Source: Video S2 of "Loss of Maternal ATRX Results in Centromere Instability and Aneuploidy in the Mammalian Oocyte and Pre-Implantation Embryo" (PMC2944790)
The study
The authors made transgenic mice in which an RNAi hairpin, driven by the oocyte-specific ZP3 promoter, targets the chromatin-remodelling protein ATRX in growing oocytes. They examine chromatin, meiosis, fertility and early embryos.

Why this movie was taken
It is the transgenic (ATRX-RNAi) half of a pair; Video S1 is the control. Fully grown germinal-vesicle-stage oocytes were injected with mRNA for histone H2B-GFP, which labels chromosomes (green), held in milrinone for 3-4 h so the protein could be made, then matured in vitro in M2 medium at 37°C. Laser scanning confocal z-stacks (every 1.3 µm) were reconstructed at each time point. The grey background seems to be a transmitted-light image (not stated). Single panel; green at the frame edge may belong to neighbouring oocytes. Frames are 20 min apart; the printed clock runs from 0 to 18000 s (5 h). The paper does not say which point of maturation the clock zero corresponds to. No scale bar is given.

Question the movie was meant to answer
How do the chromosomes of an ATRX-RNAi oocyte behave over time during meiotic maturation in vitro?

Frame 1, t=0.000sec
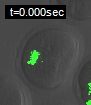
The subject is a fully grown mouse oocyte inside its zona pellucida, with H2B-GFP marking its chromatin. In a normal oocyte, milrinone keeps cAMP high and the oocyte arrested in prophase I; washout lets CDK1 rise, the germinal vesicle breaks down and 20 bivalents condense. A spindle without centrioles then assembles, aligns the bivalents at its equator and moves to the cortex, and homologues separate, half of them leaving in a small polar body. ATRX binds pericentric heterochromatin in mouse oocytes, so depleting it tests whether chromosomes still align and segregate properly when that chromatin is compromised.

This oocyte has already resumed meiosis: its chromatin is condensed into one compact, knobbly mass with no round nucleus around it, and no polar body is evident, so it is probably in late prometaphase or metaphase I. The mass lies well off-centre, nearer one side of the cortex, and forms an irregular, elongated band, as expected for bivalents gathering on a spindle, which is itself unlabelled. Alignment looks incomplete, since chromatin juts out at one end toward the near cortex. A small separate spot lies on the cytoplasmic side; it could be an unaligned chromosome, a fragment or an H2B-GFP aggregate, and only its later behaviour can tell.

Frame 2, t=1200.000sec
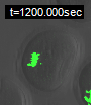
The oocyte is still holding its bivalents together before anaphase I. The H2B-GFP chromatin remains one mass, with no division into two sets and no polar body. The mass keeps its off-centre place relative to the cortex; its small displacement is shared by the whole cell, so it is drift rather than spindle migration.

Within the mass, the main band looks slightly narrower, but chromatin at one end still projects toward the near cortex, now as a more distinct arm. Most bivalents are probably under balanced pull from both poles while at least one stays off the equator, although a tilted plate could look similar in projection.

The separate spot has persisted and lies slightly closer to the band, which makes a passing speck of noise unlikely. It could be a chromosome or fragment being drawn in by microtubules, but the shift is small, and an H2B-GFP aggregate remains possible.

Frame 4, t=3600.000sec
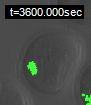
The oocyte is drawing its bivalents into a tighter plate and bringing them nearer the cortex, still without anaphase. By 2400 s the arm reaching toward the cortex has shortened, and by 3600 s the H2B-GFP chromatin is a stubbier, compact band with only a small projection on its cortical side. The lagging bivalent has probably congressed as kinetochore attachments became balanced, though rotation of the plate could also shorten the arm in projection.

Unlike in the previous interval, the chromatin now moves beyond the cell's own drift, closing on the cortex and sliding along it. The plate also tilts to stay roughly parallel to the nearby cortex, as it would if the unseen spindle points toward it. In normal mouse oocytes, actin drives this migration.

The separate spot is gone by 2400 s. It may have joined the plate, but fading below detection is equally possible, so its identity remains open. ATRX depletion has not prevented gross congression here.

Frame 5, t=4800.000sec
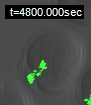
The oocyte has entered anaphase I and is already pushing out the first polar body, but its chromosomes are not separating cleanly. Within 20 min the single H2B-GFP plate has become two masses, one deep in the cytoplasm and one in a cortical protrusion under the zona, where the oocyte's edge now notches inward. They parted obliquely across the former plate, which supports a spindle pointing toward the cortex. In normal oocytes APC/C activation frees separase to cut cohesin and release the homologues (PMC9747930); here that step is inferred from the separation.

Chromatin still spans the gap and makes up about a quarter of the projected signal: a thin strand runs from the inner mass to a clump near the division plane, with another small piece beside the outer mass. The control oocyte of the pair, at a similar separation, has nothing visible between its two sets. These pieces are probably lagging chromosomes and a stretched bridge, although overlap in projection could join separate laggards. Faulty kinetochore attachments or entangled pericentric DNA could cause this, and ATRX loss could promote either. The plate's gross alignment therefore did not guarantee clean segregation.

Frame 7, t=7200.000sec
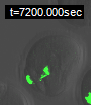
The oocyte is finishing anaphase I by sorting its trailing chromatin to one side or the other, and most of the midzone material ends up on the oocyte side. By 6000 s the outer set has flattened into a band in the budding polar body, trailing a thin strand inward. A rounded clump sits alone between the sets, with no visible link to the inner one. By 7200 s that strand has retracted, leaving a small speck, and the clump has apparently been drawn out into a stretched arm joined to the inner mass, its tip near the faint new boundary.

The loss and return of the inner link favours a lagging chromosome or group over one continuous bridge, though a strand below detection could have persisted. The arm is probably under tension, pulled poleward while its tip is held by spindle midzone microtubules, an entangled partner or the closing furrow. If whole homologues were retained, the egg would be aneuploid, but chromosomes cannot be counted here. Complete cytokinesis is not yet shown.

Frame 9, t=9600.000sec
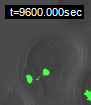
The oocyte has pulled most of its trailing chromatin back to its own side, but leaves small pieces stranded between the two sets. By 8400 s the stretched arm has gone and the inner H2B-GFP mass has rounded up, so tension on the arm was probably released as its bulk joined the retained chromosomes. Two specks stay near the division boundary and have hardly moved by 9600 s, while the polar-body set thickens into a clump.

The specks lie on the axis between the sets, and a faint spur on the inner mass points toward them. They may be the remains of a bridge that broke or thinned below detection, perhaps tangled pericentric DNA, as ATRX loss might cause. They look too small for whole bivalents, but tiny lagging chromatids or H2B-GFP aggregates are possible.

Both sets stay compact, which fits normal mouse oocytes passing to meiosis II without rebuilding a nucleus. Whether the inner set will form a metaphase II plate, and whether abscission is complete, cannot yet be seen.

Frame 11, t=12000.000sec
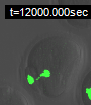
The oocyte still has chromatin strung toward the division boundary, so its retained chromosomes are probably not free of the first division. The stranded specks have barely moved relative to the boundary. The inner H2B-GFP mass instead grows a short spur toward them by 10800 s, then a thick arm that meets them by 12000 s, forming a tapering strand that stops just short of the polar-body set.

This weakens my earlier reading that the arm's tension had simply been released: a thread too thin to detect probably kept the specks tethered. Entangled pericentric DNA, anchored at the boundary, could be drawn out as a forming meiosis II spindle rearranges the inner chromosomes. Alternatively, a chromosome could be moving out along leftover midzone microtubules, or rotation of the mass could be exposing an arm.

The polar body's outline is clearer, but abscission remains unproven, and the inner set shows no clear metaphase II plate.

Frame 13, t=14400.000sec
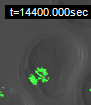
The oocyte is loosening its retained chromosomes from the compact post-anaphase clump, probably as a meiosis II spindle assembles among them. By 13200 s the inner H2B-GFP mass has opened gaps, and by 14400 s it is a wide array of rods and knobs, nearer the polar body. The chromatin still looks condensed, so this fits prometaphase II, with microtubules pushing and pulling individual dyads, rather than a nucleus re-forming. It comes late: about 140 min after the divided sets first appeared, against about 100 min in the paired control and about 80 min from anaphase onset in other mouse oocytes (PMC6680117).

The arm seen at 12000 s was probably the start of this dispersal, at least in part, rather than only a stretched tether. The two sets are visibly separate at 13200 s but joined by chromatin at 14400 s. A chromosome from the spreading array may thus have reached the boundary, or a thread below detection may have persisted; overlap in projection is also possible.

The polar-body chromosomes have become ragged too, perhaps moved by their own microtubules. The control's polar-body set does the same as its egg chromosomes loosen, so this is not a defect in itself. Neighbouring oocytes' signals also change by 14400 s, so a shift in imaged depth may contribute, but the inner set had already loosened before that.

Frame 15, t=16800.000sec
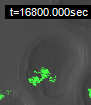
The oocyte's meiosis II spindle now seems to be pulling on its retained chromosomes without aligning them all. By 15600 s the inner H2B-GFP array has drawn out into thin, roughly parallel strands. In normal prometaphase II, mouse chromosomes move toward the poles on parallel tracks before congressing, and a few travel as far as the poles (PMC6680117), so this may be an exaggerated or delayed form of that step. By 16800 s much of this chromatin has gathered into a central knot, with small groups left on opposite sides of it. That layout fits a loose equatorial cluster with unaligned dyads or single chromatids near both poles of an unlabelled spindle. Premature chromatid separation is possible but cannot be resolved here. Overall the retained chromatin is still spreading, not tightening.

The chromatin link to the polar-body set persists at both times and becomes thicker and brighter than at 14400 s, which makes chance overlap less likely, though projection cannot exclude it. Tangled pericentric DNA, as ATRX loss might leave, could hold the sets together; alternatively, microtubules may be drawing chromosomes through an unclosed division boundary. The polar-body chromosomes are more irregular in outline, which the control's also become, so only the disorder in the oocyte's own set stands out.

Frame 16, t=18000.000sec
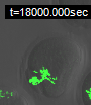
The oocyte ends the movie still holding its retained chromosomes in a disordered, meiosis II-like array, with no clean metaphase II plate. The central H2B-GFP knot persists between outlying groups, but it is too irregular to reveal a spindle equator. The outliers have not congressed in 20 min: on one side a short rod has lost its visible link to the knot, while on the other the chromatin now extends from it as two roughly parallel strands. These could be dyads or chromatids pulled toward opposite poles, or chromatin stretched between entangled partners.

The thick link to the polar-body set, present since 14400 s, survives a fourth frame, so a real connection is more likely, though projection still cannot exclude overlap. The polar-body chromosomes have drawn into a rounder clump, so their earlier spreading was not progressive.

At least 220 min have passed since anaphase I, whereas other mouse oocytes reach metaphase II in about 150 min (PMC6680117). The paired control tightened its chromosomes into a bar-like plate within about 80 min of loosening; this oocyte has had about as long but has spread wider instead. Gross alignment in meiosis I was thus followed by untidy segregation and poor realignment. ATRX loss at pericentric heterochromatin could explain this, but one oocyte of each kind cannot prove it.

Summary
A maturing mouse oocyte aligns its bivalents on a spindle, carries them to the cortex, and sends half the homologues into a polar body. It then normally holds its remaining dyads at metaphase II. Here H2B-GFP shows only chromatin, so spindle behaviour is inferred.

From 0 to 3600 s the ATRX-RNAi oocyte gathered its condensed bivalents into a stubby plate and moved it closer to the cortex. Anaphase I began between 3600 and 4800 s, as a polar body bulged out, but chromatin trailed between the two sets. By 8400 s most of it had joined the oocyte's set, which rounded up, while specks remained near the division boundary through 9600 s. From 10800 s the retained set extended toward them, and by 13200-14400 s it had loosened into rods and knobs, probably on a forming meiosis II spindle. A chromatin link to the polar-body set, not visible at 13200 s, appeared by 14400 s and thickened. From 15600 to 18000 s the retained set became stretched strands, then a central knot with outliers. No clean metaphase II plate formed.

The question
The movie answers this partly. This oocyte's chromosomes congressed roughly (0-3600 s), separated at anaphase I with lagging or bridging chromatin (4800-7200 s), left pieces near the division boundary (8400-9600 s), and then failed to form a tidy metaphase II plate by the end (13200-18000 s). Gross alignment and polar-body extrusion therefore still occurred, while segregation and later realignment looked defective.

The paired control oocyte divided at about 2400 s, had no visible chromatin between its separated sets by 3600 s, loosened its retained set at about 8400 s and had it back in a compact bar-like plate by about 13200 s, which lasted to the end. The trailing chromatin and the missing plate therefore distinguish these two oocytes. The ATRX-RNAi oocyte had at least 220 min after anaphase I, more than the roughly 150 min other mouse oocytes need to reach metaphase II (PMC6680117). It loosened only about 80 min before the end, however, so severe delay and outright failure to align cannot be told apart.

The movie does not show chromosome number, kinetochore attachments or whether the late link is continuous. One oocyte of each kind cannot show that ATRX loss is the cause.

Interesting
First, stranded chromatin stayed near the division boundary, and from 14400 s a link spanned it. Entangled pericentric DNA could have persisted below detection after anaphase, or spreading chromosomes could have entered an unclosed boundary; the visible gap at 13200 s leaves both open. I am moderately sure of the trailing chromatin, less of the link. Rotating the original z-stacks, centromere FISH and staining for PICH, which coats ultrafine bridges, would test this.

Second, the retained set stayed compact for longer before loosening, about 140 min after the divided sets appeared against about 100 min in the control. Tethered chromatin may hold chromosomes together, or CDK1 may rise again slowly. Confidence is low, with one oocyte each and 20 min sampling; more oocytes and a live CDK1 sensor could distinguish these. Polar-body chromosomes became ragged as the oocyte's own set loosened in both oocytes, so that part is not a sign of ATRX loss.

Third, retained chromatin stretched into thin, roughly parallel strands by 15600 s, some still present at 18000 s. Normal prometaphase II chromosomes also move on parallel tracks toward the poles (PMC6680117), so the oddity may be that they do not return to the equator. Chromosome arms may be unusually extensible, or sister chromatids may have separated early. I am fairly sure of the shape, not the cause. Kinetochore-labelled live imaging, chromosome spreads and brief nocodazole treatment, to see whether strands recoil, would help.

